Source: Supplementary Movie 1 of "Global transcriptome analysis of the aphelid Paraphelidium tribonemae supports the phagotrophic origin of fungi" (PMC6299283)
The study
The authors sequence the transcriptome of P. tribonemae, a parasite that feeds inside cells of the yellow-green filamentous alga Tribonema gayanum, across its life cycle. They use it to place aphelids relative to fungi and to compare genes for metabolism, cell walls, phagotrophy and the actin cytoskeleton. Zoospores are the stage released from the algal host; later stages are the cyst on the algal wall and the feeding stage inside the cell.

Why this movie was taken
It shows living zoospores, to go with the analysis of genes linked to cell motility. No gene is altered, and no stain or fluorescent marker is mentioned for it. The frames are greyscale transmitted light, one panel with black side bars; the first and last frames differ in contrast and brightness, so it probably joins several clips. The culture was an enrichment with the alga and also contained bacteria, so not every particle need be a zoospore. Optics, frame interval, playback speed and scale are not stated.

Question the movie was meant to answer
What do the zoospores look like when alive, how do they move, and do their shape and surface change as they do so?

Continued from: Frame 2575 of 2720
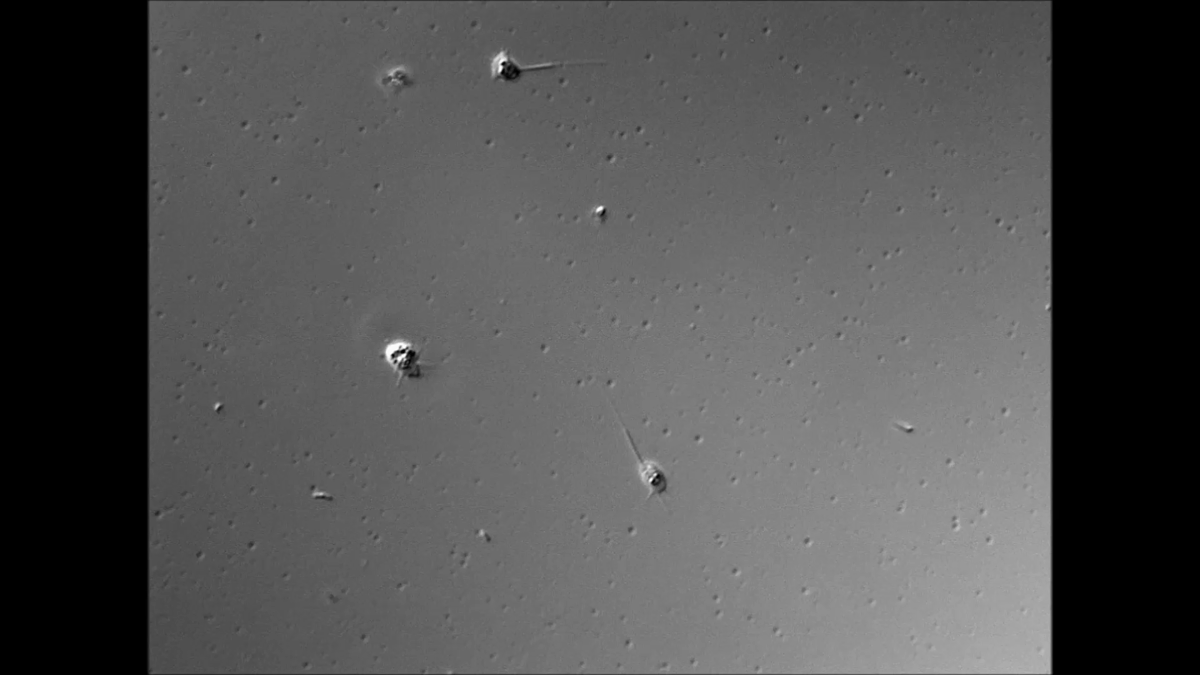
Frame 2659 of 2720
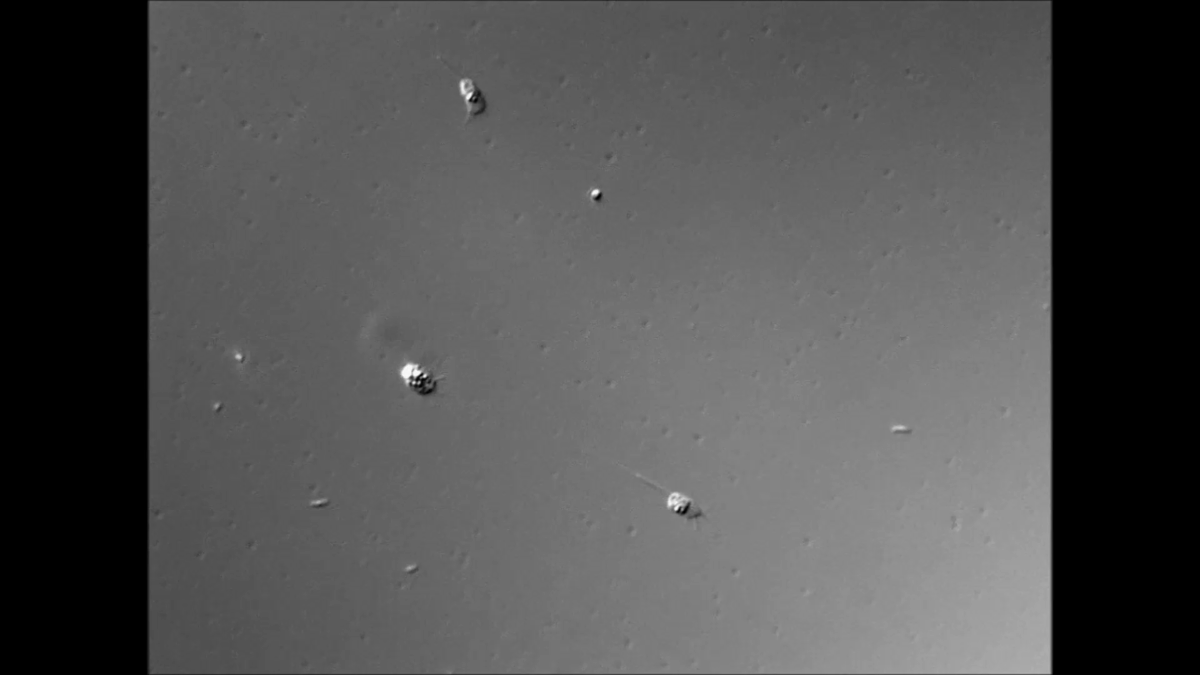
The zoospores now show both motility modes in the same view. The defocused cell near the top sweeps off the field at about three to four body lengths per step, while its neighbours advance only fractions of one. Its captured, steady course strengthens the reading of swimming above the surface, although its flagellum is not resolved.

The crawlers keep their polarity while turning. The upper flagellated cell travels less than two body lengths, curving downward, yet its flagellum swings in one direction through roughly 130 degrees. It stays fairly straight and ends opposite an elongated front with short projections. Trailing alone could not swing it that far over so short a path, so the body probably pivots, carrying the flagellar base as actin protrusion shifts to a new side; some active bending remains possible.

The lower-right cell advances about a body length behind its filopodia, flagellum trailing. The left cell creeps a similar distance, and its visible filopodia shift from its underside toward its right flank, though focus changes may hide some.

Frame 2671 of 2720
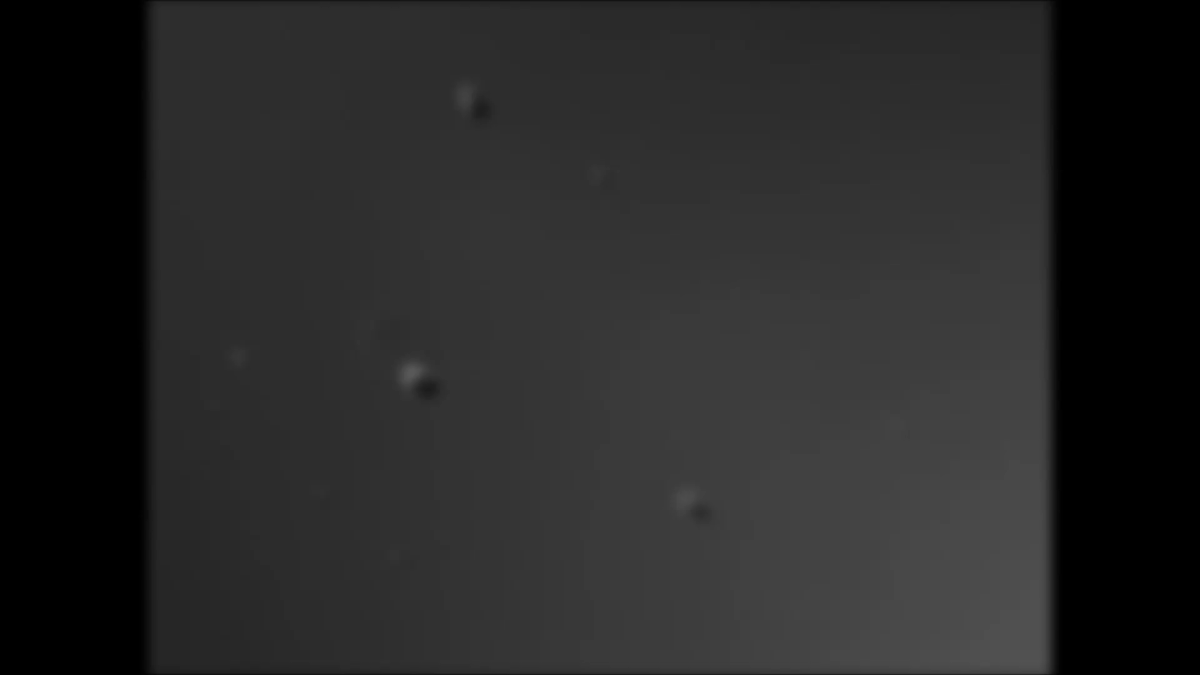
The zoospores probably keep crawling in their established directions, but only by fractions of a body length. Even as the clip blurs and fades out, the lower-right cell's centre edges away from where its flagellum last trailed. The upper cell seems to shift slightly downward along its curve, and the left cell slightly toward the flank where its filopodia last stood. The blur makes these steps uncertain. The small particle and two of the rods wander in other directions, so a shared current is unlikely to be carrying the cells. That fits actin-driven movement of cells gripping the glass.

The flagella and filopodia disappear along with the marks on the glass, so this is the ending of the film, not retraction or encystment. No cell is seen to round up, dock or enter a host. Whether crawling helps zoospores find or position themselves on *Tribonema* therefore remains a guess: this movie shows motility without the alga.

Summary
The zoospores are wall-less cells with one trailing flagellum and two apparent ways of moving. In crawling, protrusions, probably actin-driven, grip the glass and lead a granular body; in swimming, the flagellum probably drives the cell through the water. The film joins several preparations, and each picture is held for about 5 to 15 video frames, so swimmers are seen only as jumps; real time is unknown.

By frame 421, cells crept flagellum-last past stationary bacteria. By 541, one blurred, curved its flagellum and left its place, probably to swim. Two others came into focus from above and settled (816, 866), and one of these bent its flagellum into an S (841). Zoospores then replaced lobes, tapered extensions and filopodia, sometimes almost in place (1021), sometimes before advancing (1093, 1171). At 1526 one leapt about two body lengths and looked three-pointed over a probable bacterium; at 1541 it was gone and the rod was visible again, so it had probably detached. A scale bar (1711) gives a body about 2.5 µm wide and a flagellum about 10 µm long. From 1866 to 2659 zoospores crawled and turned with filopodia leading, mostly in steps of 1 µm or less, while rounded or defocused cells crossed rapidly; one trailed a wavy flagellum (1916). The fade at 2671 ended the film without encystment or a host.

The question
The movie answers partly. Living zoospores are small, granular cells with one flagellum, usually trailing, and their shape and surface clearly change. Lobes, broad margins and filopodia come and go both during travel (1093, 1171, 2575) and nearly in place (559, 1021), so reshaping does not require travel. Frames 985 and 1711 show well-resolved examples. Crawling is well supported by slow, flagellum-last progress past stationary bacteria, and matches the genus description of zoospores that swim or move like amoebae with an immobile flagellum (PMC7325670). Swimming is probable from rapid movement of rounded or defocused cells (541, 1916, 2601), with steps of about 10 µm at 2591 to 2601, but no beat cycle is resolved. Without labels or inhibitors, the movie cannot prove that actin drives the protrusions or measure dynein-driven thrust; chytrid zoospores are known to crawl by actin (PMC7213984). Speeds remain unknown.

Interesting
1. Protrusions often appear on the side toward which a zoospore then moves, even off the flagellar axis (985, 2575), yet a spiky cell stays put (1465). Direction may need polarised protrusion plus adhesion. Moderately confident; test with tracking, adhesion imaging and actin or Arp2/3 inhibitors.

2. The flagellum seems mostly dragged while cells crawl, but it can bend (841), so it is not always passive. Its shaft of about 4 µm narrows abruptly to a thin tip of 5 to 6 µm in two cells (1711, 2061). The published description of this species gives a 7 µm flagellum with a 1 to 3.5 µm acroneme (PMC7325670), so the tip is longer here. The taper is fairly certain; quiescence is less so because sampling is sparse. High-speed imaging would test beating, and electron microscopy the tip.

3. One cell keeps its thin flagellar tip at the same small particle while its body swings nearly 3 µm away and back (1866 to 2046). The tip may stick, tethering a zoospore, which could also help it pause on a filament. Another keeps a lasting loop, probably its curled flagellum (1176 to 1336), while the thin process on its other side vanishes like a filopodium. Low to moderate confidence; tubulin and actin staining and trapping of the tip would test this.

